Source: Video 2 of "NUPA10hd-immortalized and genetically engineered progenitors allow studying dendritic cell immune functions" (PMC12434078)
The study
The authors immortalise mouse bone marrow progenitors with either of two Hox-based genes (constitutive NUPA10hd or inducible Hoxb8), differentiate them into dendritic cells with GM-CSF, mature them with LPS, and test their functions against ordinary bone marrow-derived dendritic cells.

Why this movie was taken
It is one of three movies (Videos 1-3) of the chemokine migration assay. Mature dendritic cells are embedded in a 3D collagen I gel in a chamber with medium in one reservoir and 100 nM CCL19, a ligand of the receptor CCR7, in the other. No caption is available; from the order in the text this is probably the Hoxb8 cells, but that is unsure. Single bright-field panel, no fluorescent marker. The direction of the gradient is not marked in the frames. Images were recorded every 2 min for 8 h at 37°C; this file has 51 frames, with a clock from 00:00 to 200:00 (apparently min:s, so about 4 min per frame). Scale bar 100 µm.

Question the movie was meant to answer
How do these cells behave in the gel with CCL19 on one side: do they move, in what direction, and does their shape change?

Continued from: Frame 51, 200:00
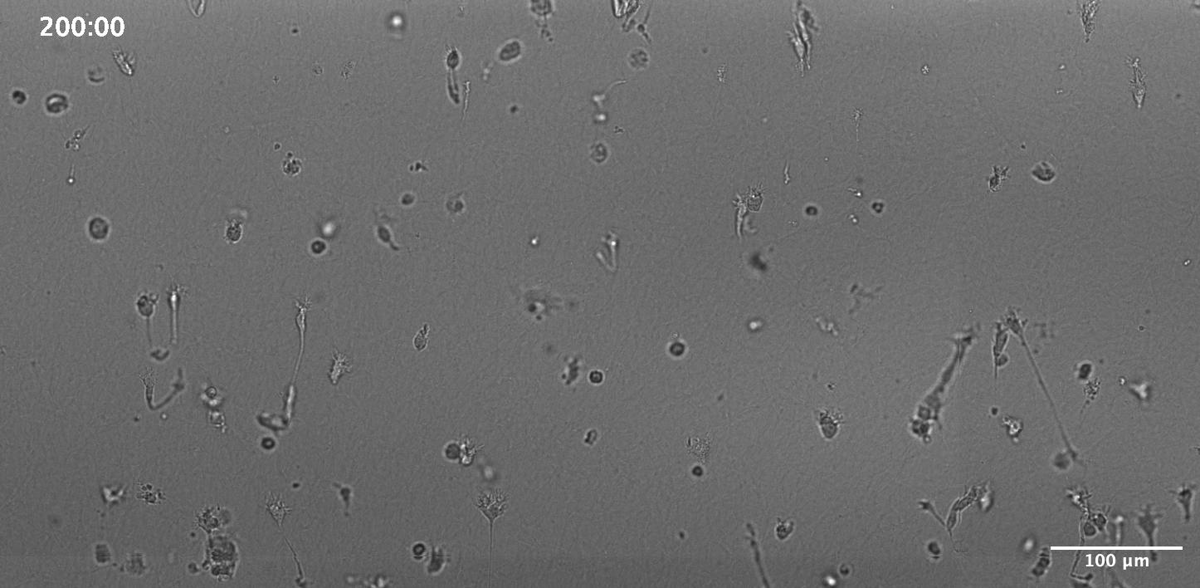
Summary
Mature dendritic cells cross collagen by extending a front, holding the rear, then releasing it. Actin polymerisation probably drives the front and myosin II the rear; neither is labelled. At 00:00 several cells were already polarised, and by 16:00 they were crawling toward the long side opposite the scale bar. The faster ones covered 3-5 µm/min; with pauses included, the median net rate of tracked motile cells was about 2 µm/min. The cells kept this direction to 200:00 as others entered the field.

Rears often stayed fixed while cells stretched, some beyond 100 µm, then recoiled at 10-20 µm/min: near the scale bar by 72:00, in the centre by 116:00 and left of centre by 200:00. Some left a knob at the anchor (84:00, 172:00). Short spiky cells moved without such stretching. Branched cells often returned to one front, as beside the clump at 72:00-80:00 and at upper right at 128:00-140:00, although some branched shapes came apart into two cells. Contacts held some cells while others crawled past: the right-hand clump reshaped throughout without dispersing, and many round cells never moved.

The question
The cells move, and most motile ones head for the same long side: 78 of 87 tracks that moved more than 25 µm went that way, in each third of the movie. Stationary round cells in the same gel argue against drift. Shape changes strongly: cells switch between spindles, forks and short spiky forms, with fronts usually facing the direction of travel (48:00, 96:00, 152:00).

The movie answers movement and shape clearly, but chemotaxis only partly. The shared direction fits CCR7 sensing of CCL19, and the two companion migration movies show the same heading, yet the gradient is unmarked and there is no uniform-CCL19, no-CCL19 or CCR7-blocked control. Aligned collagen or another cue remains possible. The movie alone cannot identify the cell line or rank it against ordinary dendritic cells. Speeds assume the clock is correct.

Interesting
1. The less firmly held end may decide whether contraction produces advance or recoil. Rears released at 72:00, but a front fell back at 80:00; at 172:00 an arm recoiled and left a spiky patch at its old front, so it may have torn. Confidence is moderate, because adhesion and force are unseen. Imaging Lifeact and myosin II with collagen reflection, with and without blebbistatin or integrin blockade, would test this.

2. Competing fronts may cost progress. The upper-right V stalled at 128:00, then its vertex moved about 50 µm by 140:00 after one arm vanished; the two-armed cell near the clump stayed in place from 140:00 until its thicker arm was gone at 184:00. In other work, microtubules coordinate which dendritic cell protrusions retract, and cells without them entangle and fragment [PMC7265309]. Confidence is moderate for the stall and low for its generality, since some Vs were two cells. Membrane, nuclear and microtubule labels, tracked across many forks, would help.

3. Motile and stationary cells coexist for 200 min, often side by side, perhaps reflecting uneven maturation, viability or trapping. The coexistence is clear, but its cause is not. CCR7 and maturation-marker staining, a viability dye and sorting before embedding could separate these; sparse seeding would test contacts.

